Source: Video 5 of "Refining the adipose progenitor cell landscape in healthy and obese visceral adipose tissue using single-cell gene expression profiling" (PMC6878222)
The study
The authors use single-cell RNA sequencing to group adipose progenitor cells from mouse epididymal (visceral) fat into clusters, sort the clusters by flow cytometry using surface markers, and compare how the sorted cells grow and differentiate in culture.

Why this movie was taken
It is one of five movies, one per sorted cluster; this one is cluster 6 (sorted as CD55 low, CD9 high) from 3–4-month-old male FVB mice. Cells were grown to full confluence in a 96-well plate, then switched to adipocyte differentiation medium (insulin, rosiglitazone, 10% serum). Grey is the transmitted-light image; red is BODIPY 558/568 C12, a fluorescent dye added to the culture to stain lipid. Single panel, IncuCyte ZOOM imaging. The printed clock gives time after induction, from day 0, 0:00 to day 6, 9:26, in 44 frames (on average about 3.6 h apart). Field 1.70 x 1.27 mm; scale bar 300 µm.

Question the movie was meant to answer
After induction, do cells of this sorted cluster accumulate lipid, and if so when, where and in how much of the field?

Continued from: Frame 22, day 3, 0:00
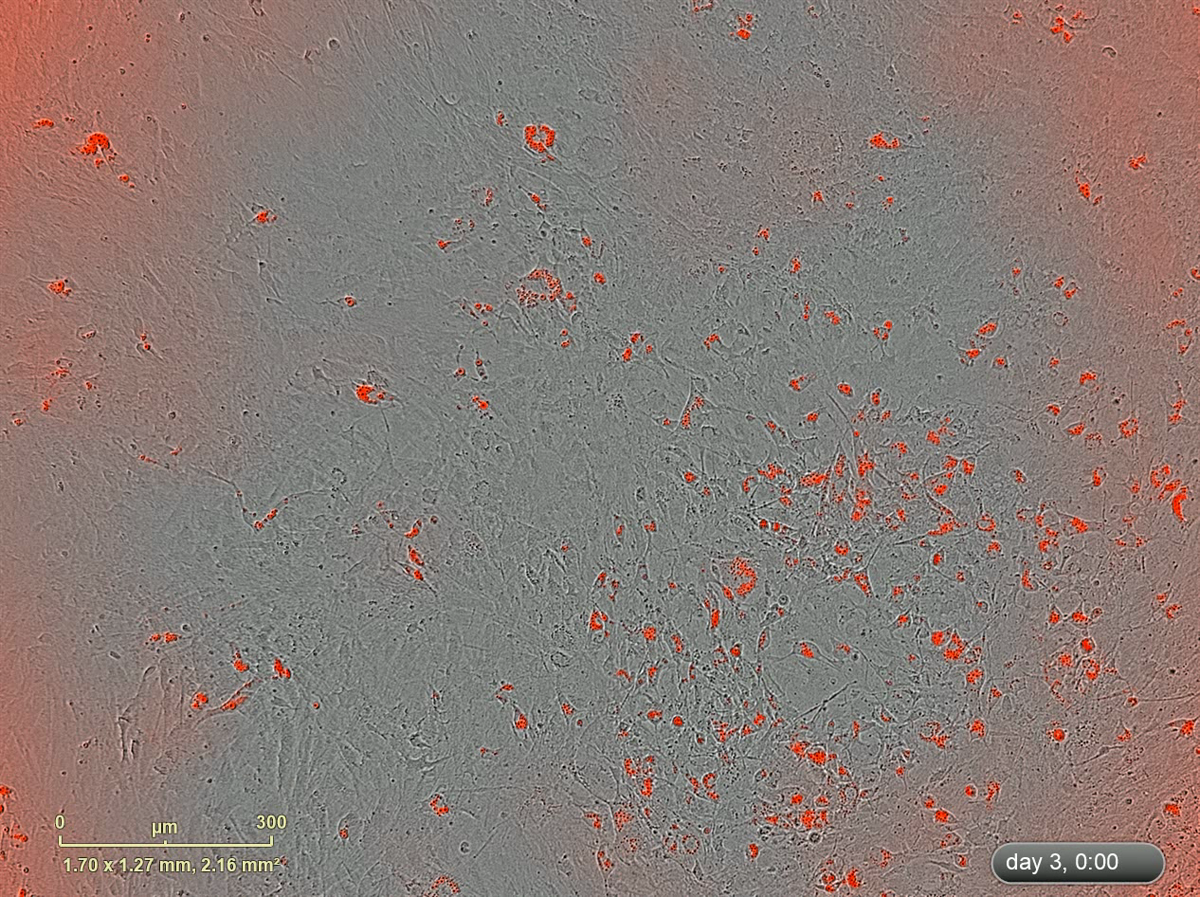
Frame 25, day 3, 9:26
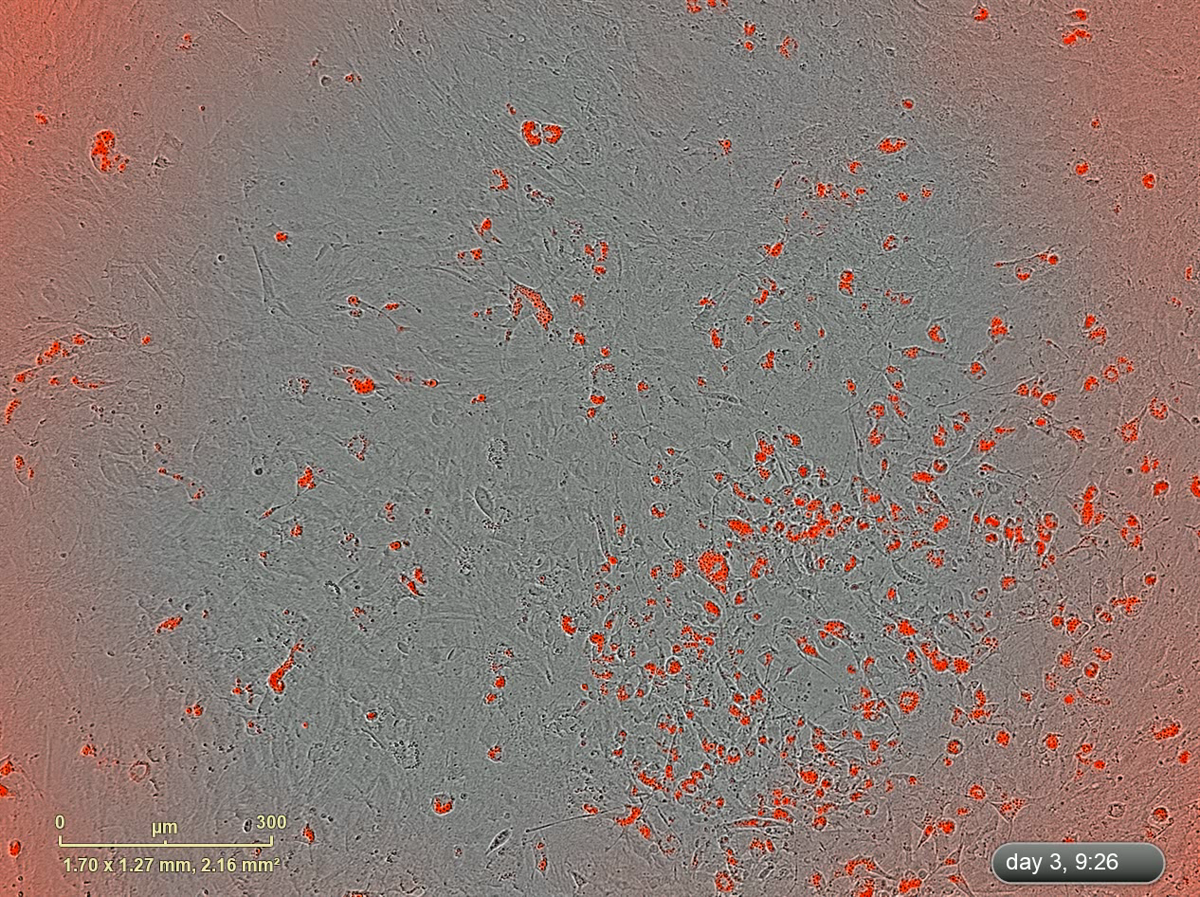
Lipid storage keeps rising, now as much by filling existing adipocytes as by recruiting new ones: BODIPY-marked area grows by about half while positive patches increase by about a third. The large responder at the inner edge of the lower-right cluster draws in from a broad, loose shape to a compact body packed with separate droplets. Many of its neighbours become rounder, with BODIPY collars around a probable nucleus. This fits continued triglyceride synthesis with actin remodelling, and the separate droplets show that stores are still multilocular.

New responders extend above the densest cluster and appear near the left margin, while much of the aligned upper-left sheet remains negative. That suggests patchy competence or local signals rather than dye supply.

Rounding is not one-way: the broad ringed cell above the centre stretches into a spindle while keeping its droplets, so lipid-bearing cells can still change shape and probably crawl. Above it, a cleft reopens between the two adipocytes that had pressed into a ring, leaving facing crescents of droplets. These two were already separate lipid-bearing neighbours on day 2, so loosened contact explains the split better than division.

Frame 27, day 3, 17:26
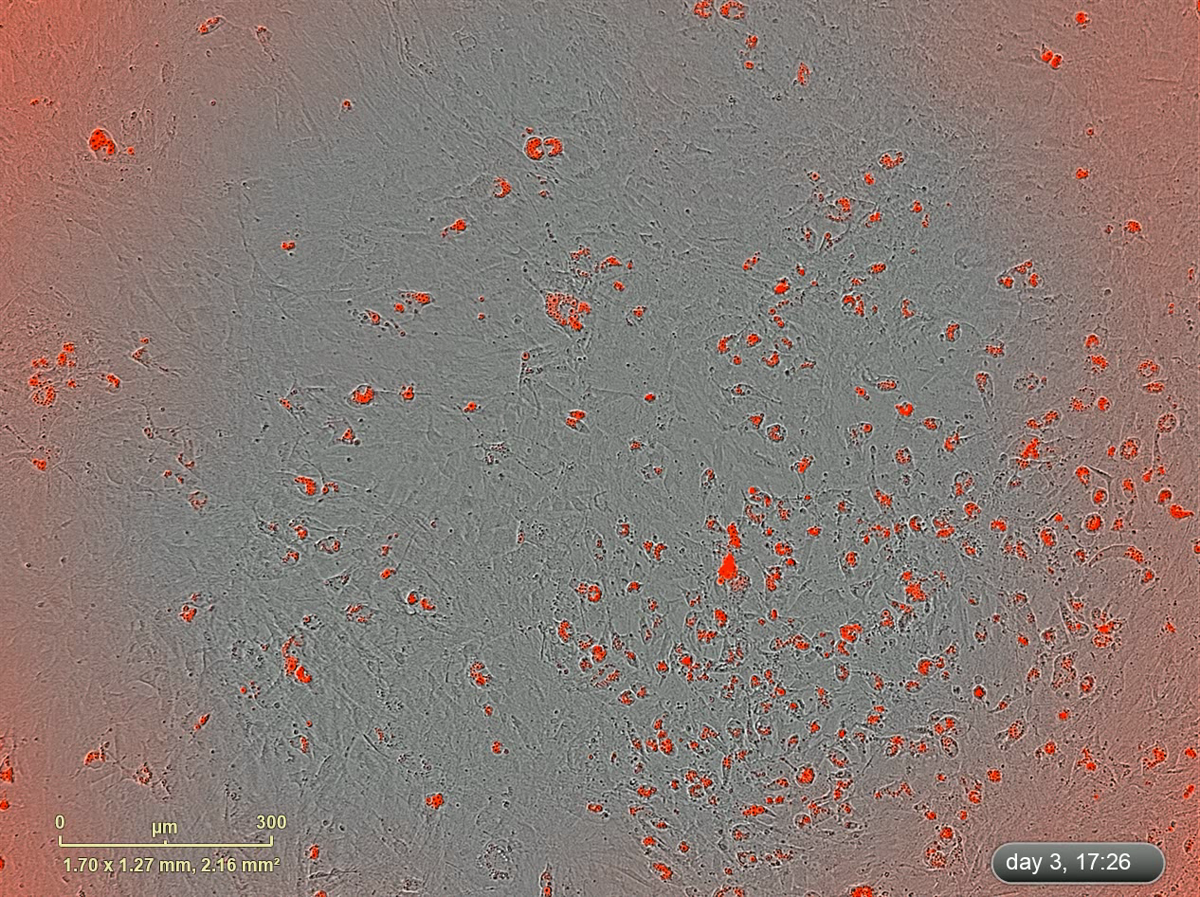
Recruitment has stopped for now and the adipocytes mainly rearrange, while the BODIPY they show falls by about a sixth, and by about a quarter in the lower-right cluster. The number of positive patches hardly changes, so cells are dimming rather than disappearing. BODIPY fills less of many cell bodies, although dark grains, probably droplets, remain in transmitted light. Lipolysis could contribute, but the well of another sorted cluster dims over the same clock hours. Shared dye supply, medium or imaging is therefore a likelier main cause, and BODIPY alone may understate stored lipid.

In the lower-right cluster, the tight group along its upper edge loosens, mostly within the first four hours, into separate, rounder cells with distinct droplets, so lipid-bearing cells probably still crawl.

The spindle-shaped responder above the centre broadens again into a ring of droplets, showing that its elongation was reversible. The large responder at the cluster's inner edge becomes lobed, then angular and solidly bright; this may be contraction, death or overlap with a neighbour. The two adjacent adipocytes above the centre stay side by side as facing crescents. The upper-left sheet stays mostly negative, so response remains patchy.

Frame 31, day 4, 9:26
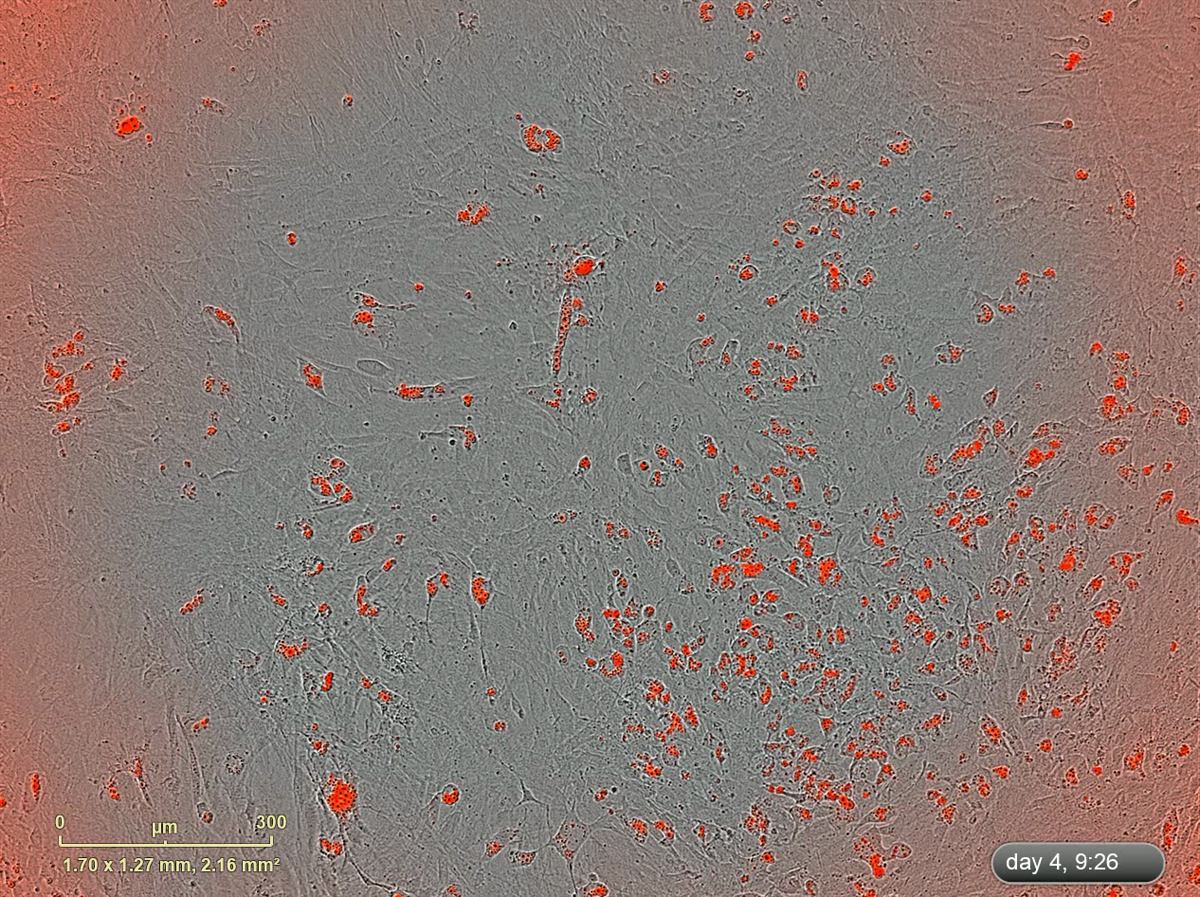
Lipid storage picks up again after the pause, mainly by filling existing adipocytes. In the lower-right cluster, BODIPY occupies more of many cell bodies by early day 4 and stays so, while droplets remain separate. Continued triglyceride synthesis fits best; changed focus or dye supply could contribute, and sustained lipolysis now looks less likely.

The adipocytes still move and change shape. Some along the cluster's upper right gather into elongated, aligned groups, while others left of centre trail long processes. The ringed responder above the centre draws out into a narrow column of droplets beside a compact, solidly bright cell, probably a neighbour, though division is not excluded. The angular bright responder loosens into several lipid-filled lobes, so overlapping cells now seem likelier than death.

A large, droplet-packed cell appears at lower left within about four hours, too fast for synthesis alone; it probably crawled or settled there. The upper-left sheet remains mostly unconverted.

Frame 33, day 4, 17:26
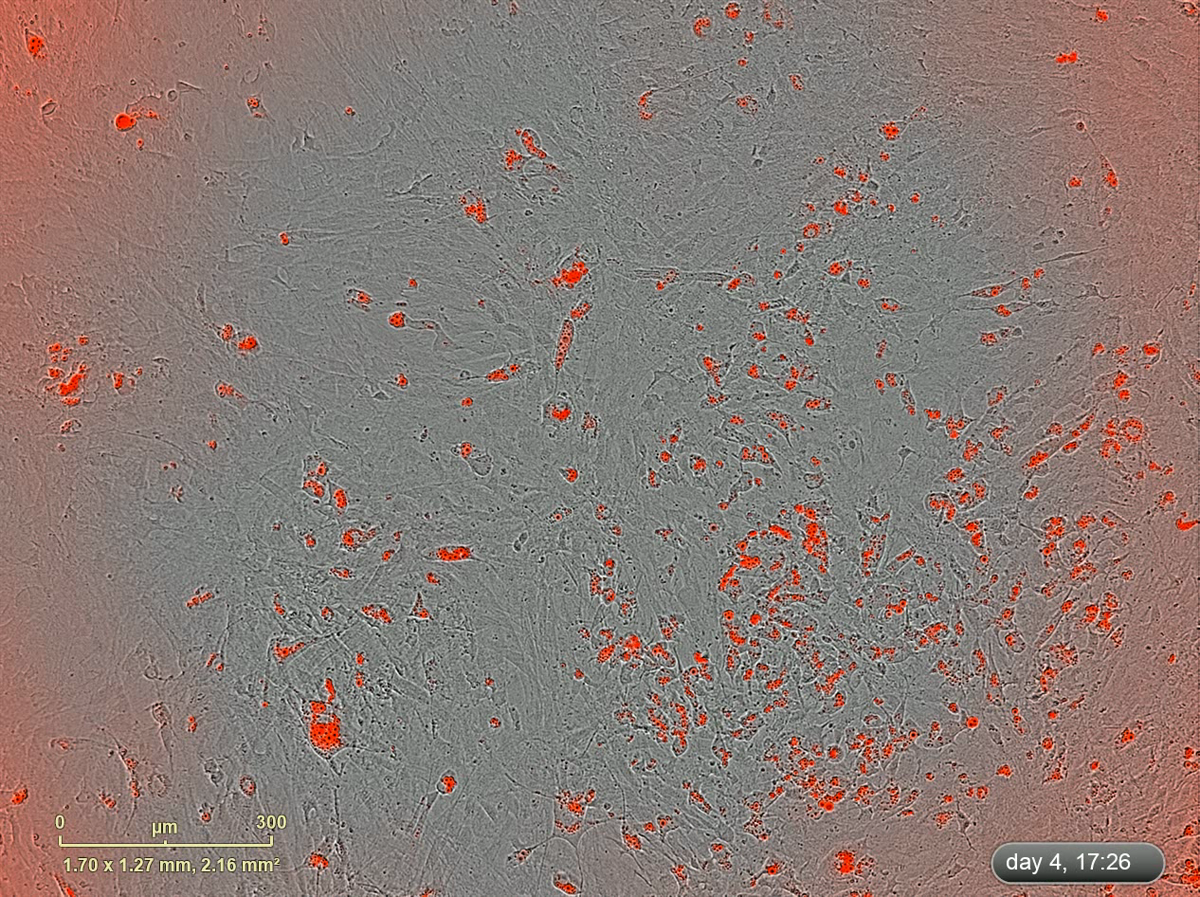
The adipocytes are mainly moving and reshaping, with only a small gain in BODIPY-marked lipid, of about 7%. The large droplet-packed cell at lower left shifts by roughly 100 µm relative to nearby cells, elongating first and travelling most in the second four hours. This supports the earlier inference that it crawled into place. Its signal then covers a broader, lobed area, which could be spreading or overlap with a neighbour as much as new triglyceride.

The responder left of centre loses its long trailing process within four hours while its body advances about 55 µm away from it, and turns into a sideways spindle without losing its lipid. Rear retraction through actomyosin contraction would do this. Within the lower-right cluster, lipid-filled cells gather into an arc and then partly loosen. Motility thus persists alongside storage, as expected of immature, multilocular adipocytes.

The two adjacent adipocytes above the centre pull apart, one elongated and one compact, each keeping its droplets. The upper-left sheet remains largely unconverted, so recruitment there is still limited.

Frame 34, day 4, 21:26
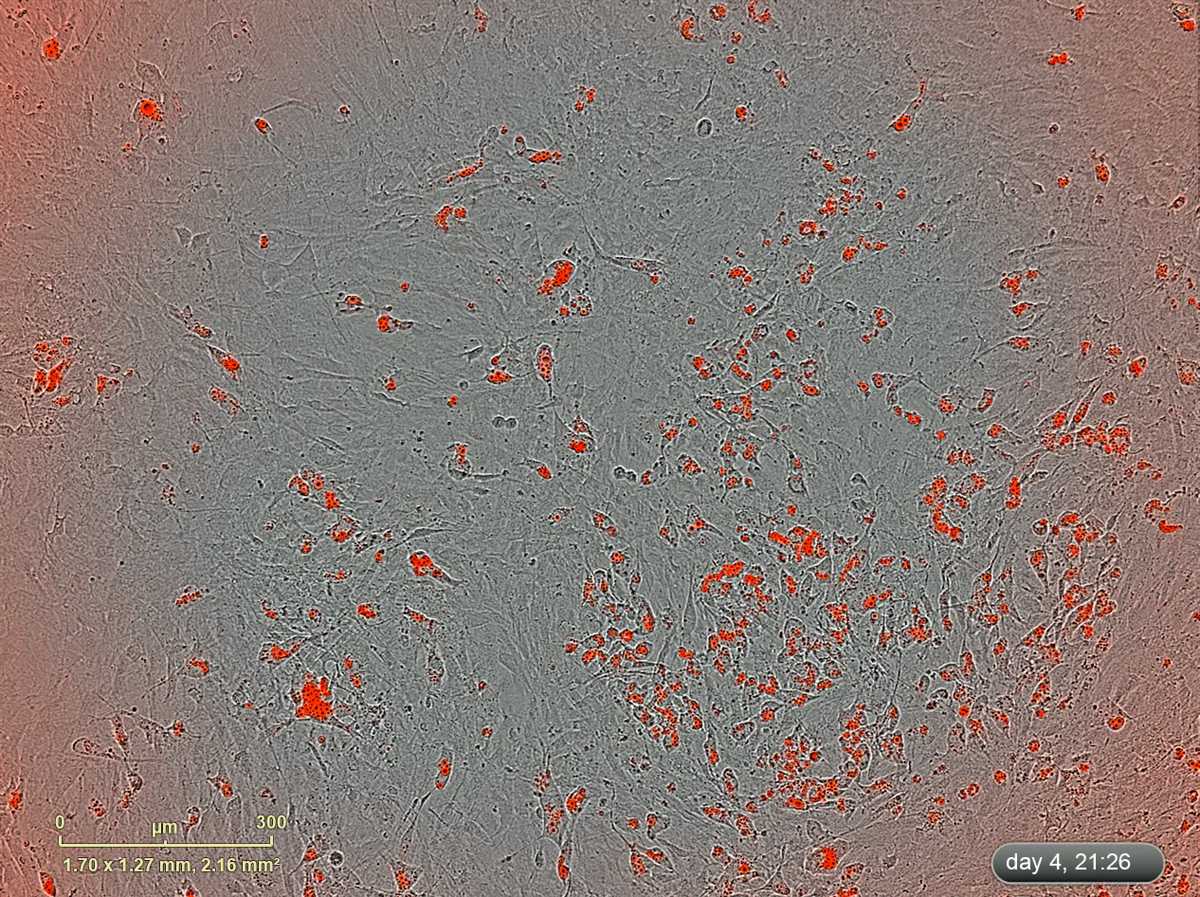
The adipocytes keep crawling and reshaping with no net gain in BODIPY-marked lipid, while some unconverted progenitors are probably dividing. Two tightly paired, round, BODIPY-negative cells, touching as a dumbbell, have appeared near the centre, where no rounded pair stood four hours ago, as expected just after cytokinesis. Chance contact or detaching cells could look similar, but late division of uncommitted progenitors would lower the adipocyte fraction even as storage continues.

The large lower-left responder keeps advancing, its centre moving roughly 40 µm. Its trailing end draws up toward the lobes ahead of it until they form one compact mass of separate droplets, with thin processes at its base. Contraction of the rear, or closer packing of overlapping cells, explains this better than new synthesis, since its BODIPY area barely changes. The responder left of centre moves on by roughly 30 µm and broadens from its spindle into a lobed body with a short tail. The elongated cell above the centre shortens again while keeping its droplets.

Lipid-filled cells in the lower-right cluster regroup into arcs, while the upper-left sheet stays largely unconverted.

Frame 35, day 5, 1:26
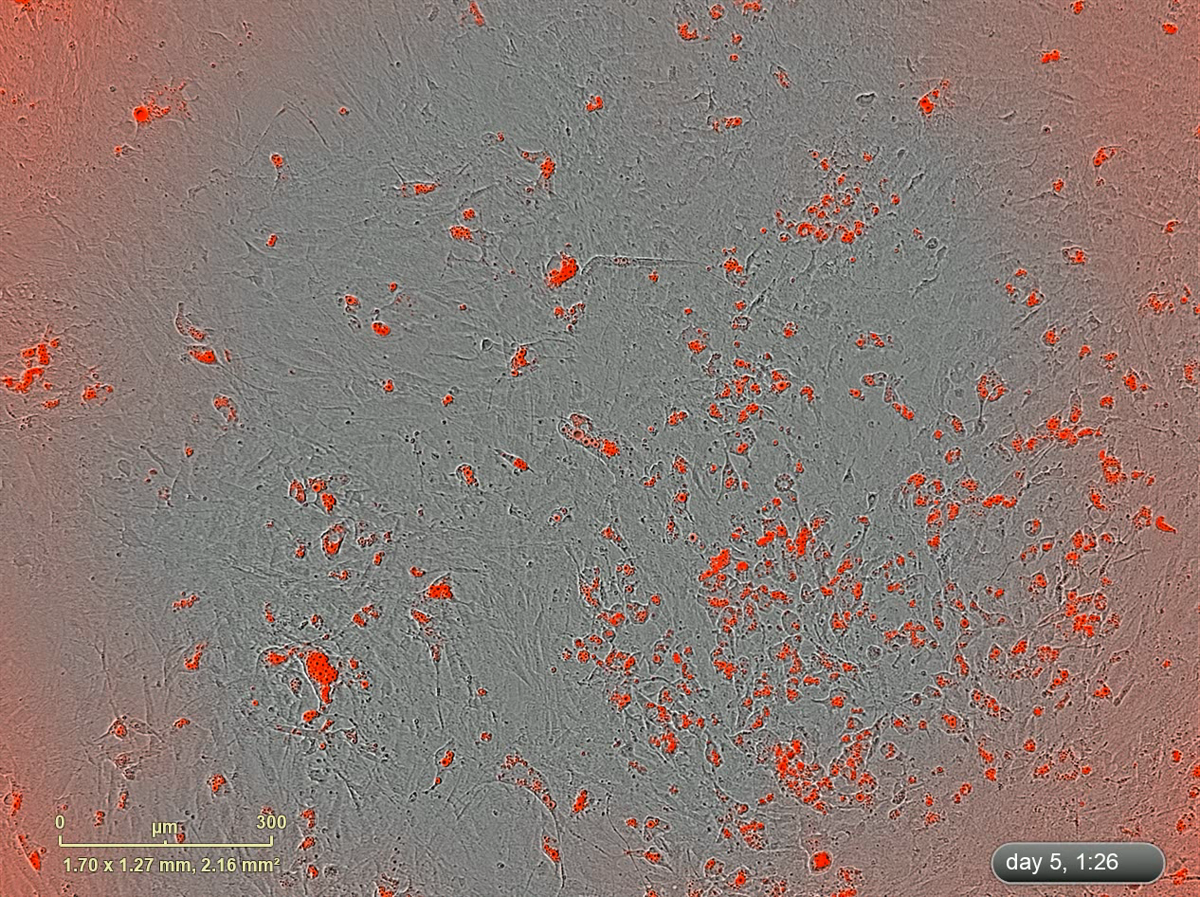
BODIPY-marked storage is rising again as the adipocytes reorganise: over these four hours its area grows by about an eighth, most of it in the lower-right cluster. Other clusters' wells step up at the same clock time, so shared dye supply or imaging probably adds to any new triglyceride.

The large lower-left responder keeps advancing, moving roughly 45 µm relative to its neighbours. Its broad, lobed mass becomes a smooth, elongated body with a narrower lipid-filled tail, while its spread basal processes disappear. Losing attachments at the rear and contracting actomyosin would produce this shape. The smoother outline fits one large cell, but tightly packed neighbours remain possible. Separate dark droplets are still visible within it, so it remains multilocular.

Above the main cluster, scattered lipid-bearing cells draw into a tighter group, while arcs within the cluster loosen and regroup elsewhere. The BODIPY-negative round pair near the centre is gone; daughter cells flattening into the sheet would explain this, but detachment is equally possible, so late division remains unproven. The upper-left sheet still shows little conversion.

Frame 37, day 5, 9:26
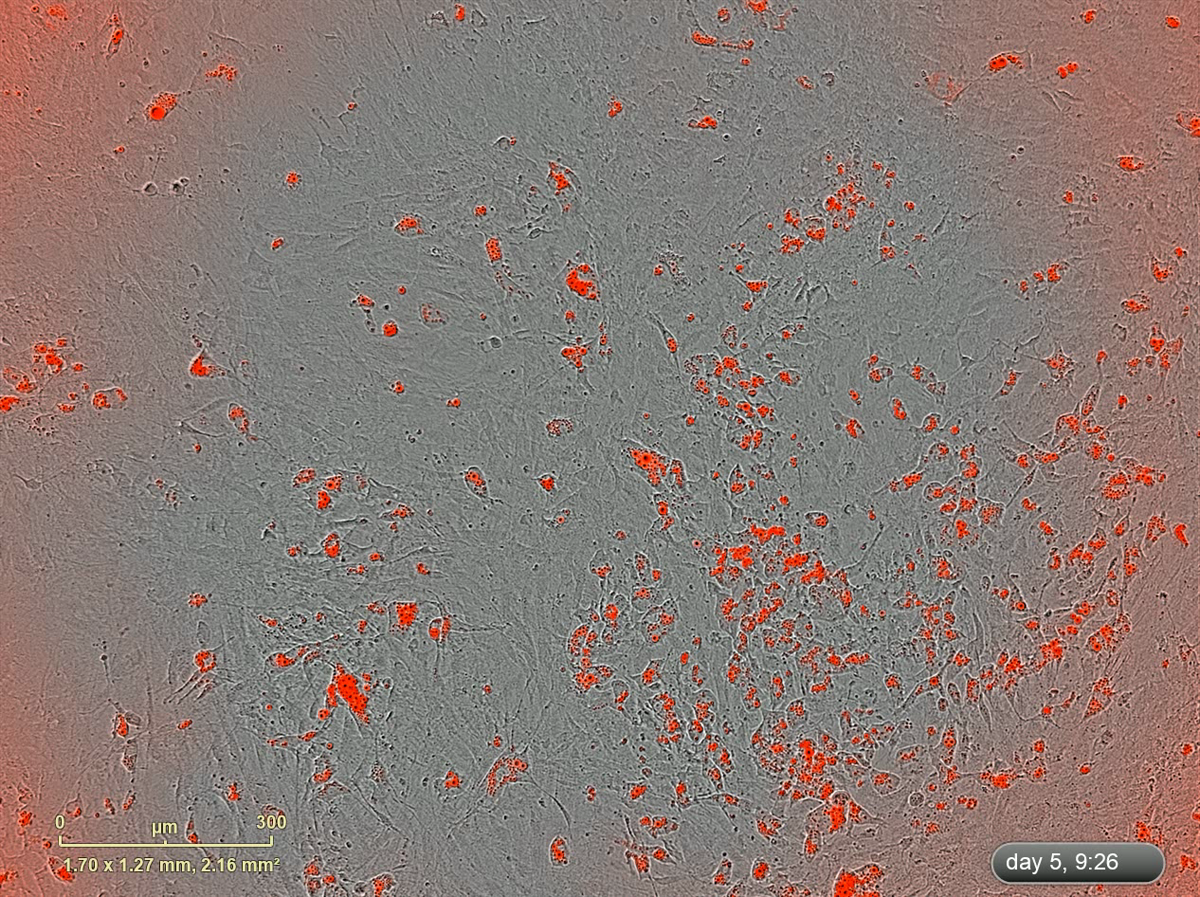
The adipocytes add slowly to their BODIPY-marked lipid, by about 8% over eight hours, while pulling spread bodies into compact ones. Near the centre, a long, partly filled cell or pair of touching cells becomes a compact, angular, BODIPY-rich mass within four hours, moving roughly 60 µm relative to its neighbours, then lengthens again. Actomyosin contraction crowding existing droplets together would fit this speed better than new triglyceride alone. Similarly, a broad, sparsely filled cell near the bottom shortens around its scattered droplets over eight hours. BODIPY brightness therefore partly reflects cell shape.

In the lower-right cluster, an open arc of adipocytes closes into a dense group, while others gather into a diagonal chain on its right side. Crawling and cell contact probably drive this, although pulling by the underlying sheet is possible. The large lower-left responder also moves on, more angular and still droplet-packed.

Two BODIPY-negative round cells appear at upper left, separated, so dying or detached cells are as likely as dividing ones. The sheet there remains mostly unconverted.

